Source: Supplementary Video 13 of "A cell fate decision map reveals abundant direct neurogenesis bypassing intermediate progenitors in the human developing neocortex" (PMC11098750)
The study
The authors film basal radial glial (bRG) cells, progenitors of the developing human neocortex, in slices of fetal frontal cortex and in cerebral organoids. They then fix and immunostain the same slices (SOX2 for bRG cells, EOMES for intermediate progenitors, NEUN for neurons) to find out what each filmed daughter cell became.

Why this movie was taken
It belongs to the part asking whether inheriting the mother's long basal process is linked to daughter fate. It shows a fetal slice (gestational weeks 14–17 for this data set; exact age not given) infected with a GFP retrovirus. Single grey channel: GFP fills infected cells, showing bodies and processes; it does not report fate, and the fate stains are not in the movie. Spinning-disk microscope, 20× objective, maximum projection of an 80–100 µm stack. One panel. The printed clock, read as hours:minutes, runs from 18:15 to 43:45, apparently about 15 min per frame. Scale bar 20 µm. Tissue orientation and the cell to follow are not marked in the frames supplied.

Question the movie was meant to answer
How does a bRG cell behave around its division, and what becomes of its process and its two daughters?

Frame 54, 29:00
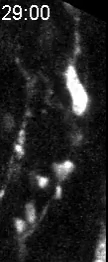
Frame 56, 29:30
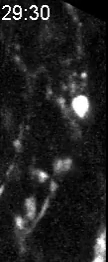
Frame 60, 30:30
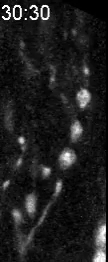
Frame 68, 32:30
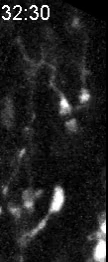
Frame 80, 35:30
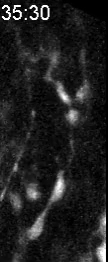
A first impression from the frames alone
Oval-cell remnant moves to a neighbouring soma and seems to be taken into it. Seen: at 30:45 the shrunken remnant has a faint arm reaching toward a thin line above the dim neighbour. By 31:45 it has shifted roughly 10 µm (from the scale bar) toward that soma. At 32:30 it is joined to it by an arm, by 33:15-34:00 it is a side lobe, and by 34:45 there is one compact, brighter body whose brightest part lies on the side the remnant came from. Known: neural progenitors and microglia can clear dying cells in developing brain. Inference: a GFP-labelled neighbour may have engulfed the remnant. It may instead be a living small cell touching its neighbour, or an overlap in depth. The notes followed the remnant only to about 29:30 and did not explain where it went.

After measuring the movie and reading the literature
Dead-cell remnant merges with a neighbour in projection
In one slice of fetal human cortex, the shrunken remains of one dying labelled cell shift next to a neighbouring cell over about three and a half hours and stop being visible as a separate body, but this flattened movie cannot tell whether the neighbour took them in, only touched them, or lay at another depth.

First, the limit: whether the neighbour took the remnant in cannot be tested here. That needs z-planes or a second reporter. The one available test, summed GFP, does not decide.

The first reader's description holds for one remnant in one movie. The bright oval cell shrinks and sheds fragments at about 28:15-29:30. What is left loses about four fifths of its summed signal between frames 54 and 71, unevenly and in a field that also dims. At 30:45 an arm runs from it to a thin line that seems to be the ascending process of a dim soma below. The centres are then 21.5 µm apart, 10 µm at 31:45 and 5 µm at 33:45. From 34:15 one body is seen, later brightest on the side the remnant came from. Drift does not explain the shift. No lasting separate cell reappears, although a small dim spot shows at frame 89.

Uptake is my leading reading at only about 35%. The movie is a maximum projection, so even contact is inferred. Before 31:15 the remnant was moving away from the soma. Most of the approach then happens in one 15-minute step, while the adjacent lower daughter also moves downward, so it may have been displaced rather than pulled. The merged body is 1.1 SD above the soma alone and 0.7 SD below the expected sum, and it dims abruptly after frame 78.

Counting weakens a general claim. Five labelled cells are seen dying in two movies, and one merges with a labelled neighbour. In Video 14, pieces of one corpse stay near a radial swelling for hours without clear entry. In Video 13, the top corpse appears joined by an arm to the upper daughter, labelled bRG in Fig. 5e, yet fades outside it. The upper-left cell's debris was not followed. Videos 9, 10 and 15 were sampled too sparsely to serve as negatives.

The paper cites this movie for process inheritance. My searches of its text and review file returned nothing on cell death or clearance. Two of Fig. 5e's times seem not to match the movie clock.

Radial Müller glia clear dying cells live in zebrafish retina. What would be new is a human fetal cortical cell doing so; this is one suggestive, unproven instance. Original z-planes for 30:45-34:45 would be the first test.

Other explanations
1. Remnant adheres to the neighbour, or is displaced next to it, and fades there without uptake (about 30%). For: simultaneous move with the lower daughter; corpse pieces in Video 14 stay near a cell for hours without clear entry; the top corpse here fades outside the cell that touches it. Against: the body is compact and bright at 75-78 rather than the lobe just fading.
2. Overlap in depth (about 25%). For: projection only, crowded field, grey sum undecided, abrupt dimming after 78. Against: an arm beforehand, and overlap persists over hours.
3. Taken up by an unlabelled cell such as microglia beside the GFP+ soma (about 7%). For: only GFP is visible. Against: nothing in the movie tests it.
4. Living small cell or detached process (about 3%). For: it has an arm. Against: fragmentation and loss of signal.
Drift: against. Held frames are confined to the start.

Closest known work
Nearest that I opened: PMC10820749 (passages only). Live zebrafish retina: radial Müller glia contact dying cells, form cups, complete some engulfment and often hand the cell to microglia. Same: a radial-type cell meets a corpse. Differs: species and tissue, and there the cell types and engulfment are identified with specific labels. What is left as new here: one possible, unproven instance in human fetal cortex.
PMC10014810 (opened, passages only): review; microglia engulf progenitors, the reverse direction.
Abstract openings only: PMC6695441 (non-professional phagocytosis in 21 normal cell lines), PMC11390485 (hair-follicle stem cells clear dying cells), PMC9674339 (microglia engulf apoptotic neurons).
Recalled, not found: doublecortin+ neural precursors phagocytosing dead cells in adult mouse niches. Eight word-matching searches found no live record of a human fetal progenitor clearing a corpse; that is a limited search.

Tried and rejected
I first took the top dying cell as the remnant; position and arm showed the finding concerns the lower-left oval cell. Drift as the cause of the shift: rejected. Grey-sum addition as proof of uptake: uninformative. Automatic tracking of the top corpse jumped to the upper daughter in most frames from 70, so it is not used; that corpse is described by eye only. Threshold blobs merged cells and serve only for the lower daughter. Uptake in Video 14: rejected, contact in projection only. Videos 9, 10 and 15 as negative controls: withdrawn, sampling too sparse. Earlier probabilities of 45% for uptake and 0.3 for the novel case were lowered after counting corpses (1 of 5).

